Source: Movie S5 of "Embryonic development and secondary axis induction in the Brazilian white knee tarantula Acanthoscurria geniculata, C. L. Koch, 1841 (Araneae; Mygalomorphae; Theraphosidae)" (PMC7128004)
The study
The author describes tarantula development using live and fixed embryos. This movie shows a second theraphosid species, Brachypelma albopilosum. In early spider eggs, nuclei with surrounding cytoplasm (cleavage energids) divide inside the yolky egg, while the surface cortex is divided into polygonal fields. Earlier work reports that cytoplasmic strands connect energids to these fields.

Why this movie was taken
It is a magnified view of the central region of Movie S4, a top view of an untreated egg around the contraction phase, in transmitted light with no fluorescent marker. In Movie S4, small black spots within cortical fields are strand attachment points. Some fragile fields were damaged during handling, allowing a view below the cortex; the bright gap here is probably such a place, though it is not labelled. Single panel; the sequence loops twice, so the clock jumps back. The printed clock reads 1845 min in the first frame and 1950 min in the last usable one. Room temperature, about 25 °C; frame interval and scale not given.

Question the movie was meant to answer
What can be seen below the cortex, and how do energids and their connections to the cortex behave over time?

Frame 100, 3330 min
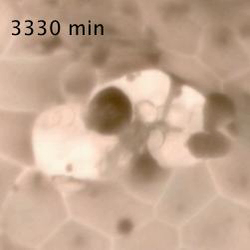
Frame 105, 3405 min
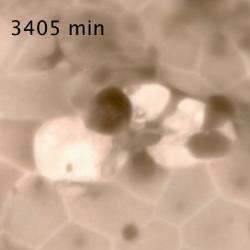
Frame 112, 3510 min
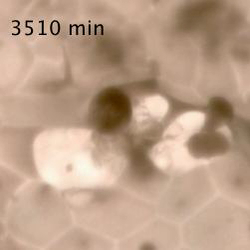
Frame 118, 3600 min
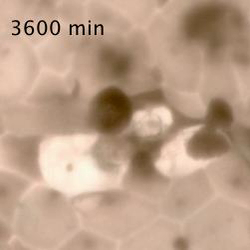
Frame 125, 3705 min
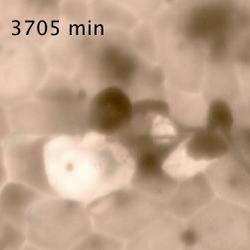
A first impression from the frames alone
Contracting cortex slides past a fixed, sharply outlined sphere. Seen: from about 3210 min, field borders, junctions and dense spots move past the sphere, first from one side and later from the neighbouring flank, while the sphere barely moves. Its outline stays legible where cortex overlaps it, and it darkens there as two absorbing layers would. Inference: the sphere is uncoupled from the moving layer and lies close to it in depth. It could be stuck to the inner face of the egg envelope, or held in deeper yolk. If it adheres to the envelope, contraction here is a shear of the whole cortex against a fixed shell, and damaged remnants act as natural reference markers for it.

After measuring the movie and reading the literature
Spider egg cortex slides past stuck debris
In one tarantula egg, a dark ball and five other dark pieces beside damaged surface patches stayed in place while the contracting surface layer moved past them, perhaps because they are stuck to the egg envelope.

The test that would settle this, a focal series or moving the envelope, cannot be run on these movies. What follows separates what is seen from what is inferred.

A spider egg at this stage is a yolky ball whose surface cortex is divided into polygonal fields. In this Brachypelma albopilosum egg some fields broke early. One gap holds a dark ball about 130 um wide, and the first reader noticed contracting cortex sliding past it.

That observation is real. From about 3210 min the upper rim of the gap travels 46-52 px (135-150 um) past the ball, whose fitted centre shifts by less than 1 px. It stays within a few pixels until 5775 min while the egg outline is still. Flow is inward from all sides, so this is contraction and not drift. The outline stays legible. The darkening is only partly as described: the lower half of the ball darkens before the neighbouring rim reaches that height.

The ball is not alone, but it is not a rule either. Of nine dark bodies examined, six stay within about 5 px through contraction, one of them only by eye in later frames. One drifts 9 px, one deforms and could not be tracked, and one round spot moves about 40 px.

Earlier frames show the ball beginning as an irregular piece in a small gap, so extruded cortical material is likely. Whether it is stuck to the inner face of the envelope is inference (about 65%). The best support is a side view of another egg in Movie S2: a fragment beside a hole moves 45 um while the hole drops about 325 um, and becomes a pillar. The neighbouring egg without a visible hole forms none. But the fragment creeps 100 um in the end, and a pillar in A. geniculata (Movie S1) seems to rise after contraction before falling. That last case is unresolved and I do not count it. Debris outside the envelope remains a live rival.

Two parts of the reader's inference need narrowing. The cortex falls away as well as shearing, and cords of cortex join several fixed pieces late on, so not every remnant is an uncoupled reference mark.

The author reports damage, collapse of the upper cortex and the perivitelline space; fixed remnants are not in the passages read. Figs. 2 and 3 show another species, and Fig. S3, which shows this hole, was not available. Contraction away from the membrane is known in another spider and friction against it in flies. This is a modest new case of a known kind, resting on damage in two eggs.

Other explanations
- Debris or leaked droplet on the outside of the envelope, about 20%. For: it would be fixed too. Against: it grows out of a cortical gap, and a thread seems to link it to the hole rim near frame 60. Not excluded without a z-series.
- Sphere held in deeper yolk, about 10%. For: energids arrest at the yolk surface. Against: similar focus to the cortical borders before contraction, sharp while bodies moving nearby are blurred, and fixed through later cell movements.
- Stiff stump rooted in the tissue, for the S2 and S1 pillars only; comparable in likelihood to a tether for S1, where the pillar rises then falls.
- Stage drift or cropping, under 2%. Against: constant silhouette and inward motion from all sides.
- Automatic exposure as cause of darkening: other patches do not darken together with the sphere in frames 95-110. Glare from the shrinking hole or a penumbra remains possible and untested.

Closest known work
Nearest opened: PMC7128004 (passages), same movies; reports damage, collapse and perivitelline space. Left as new: six dark pieces in one egg that stay put while cortex passes.
- PMC4982120 (passages): P. tepidariorum contracts at stage 2, leaving a space under the vitelline membrane; no pinned remnants in the passages read.
- PMC3141654 (passages): C. salei egg contraction; no fixed markers in the passages read.
- PMC6509404 (passages): Drosophila blastoderm meets friction that varies with distance to the vitelline membrane; same mechanical idea, using a magnetic particle.
- PMC13547755 (abstract only): chick blastoderm border adheres to the vitelline membrane.
- Insect blastoderm attachment to the envelope is recalled, not found in the searches.

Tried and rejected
- First S4 sphere template was off-centre and is discarded; circle fits replaced it. A re-centred template gives up to 7 px at frame 280 with poor match (0.62), where dark bodies overlap it.
- Frame-to-frame integer NCC hides slow drift and snagged on cortex; not relied on.
- Direct template jumps of 30-40 px for UL1 and UL2 are swaps: each template locks onto the neighbouring piece. Strips and centroids show both in place.
- Centroids for clump A after frame 228 and the hole spot are captured by other dark bodies or the rim; the lower remnant's late shifts (15 px by frame 386) include reshaping.
- Pillar-tip threshold estimate in S2 was replaced by the gradient edge.
- First S1 kymograph columns missed the pillar; repeated at the right columns.
- S1 was dropped as a repeat after that test. Frames after 146 were not counted as repeats. Exposure change was rejected as cause of darkening.

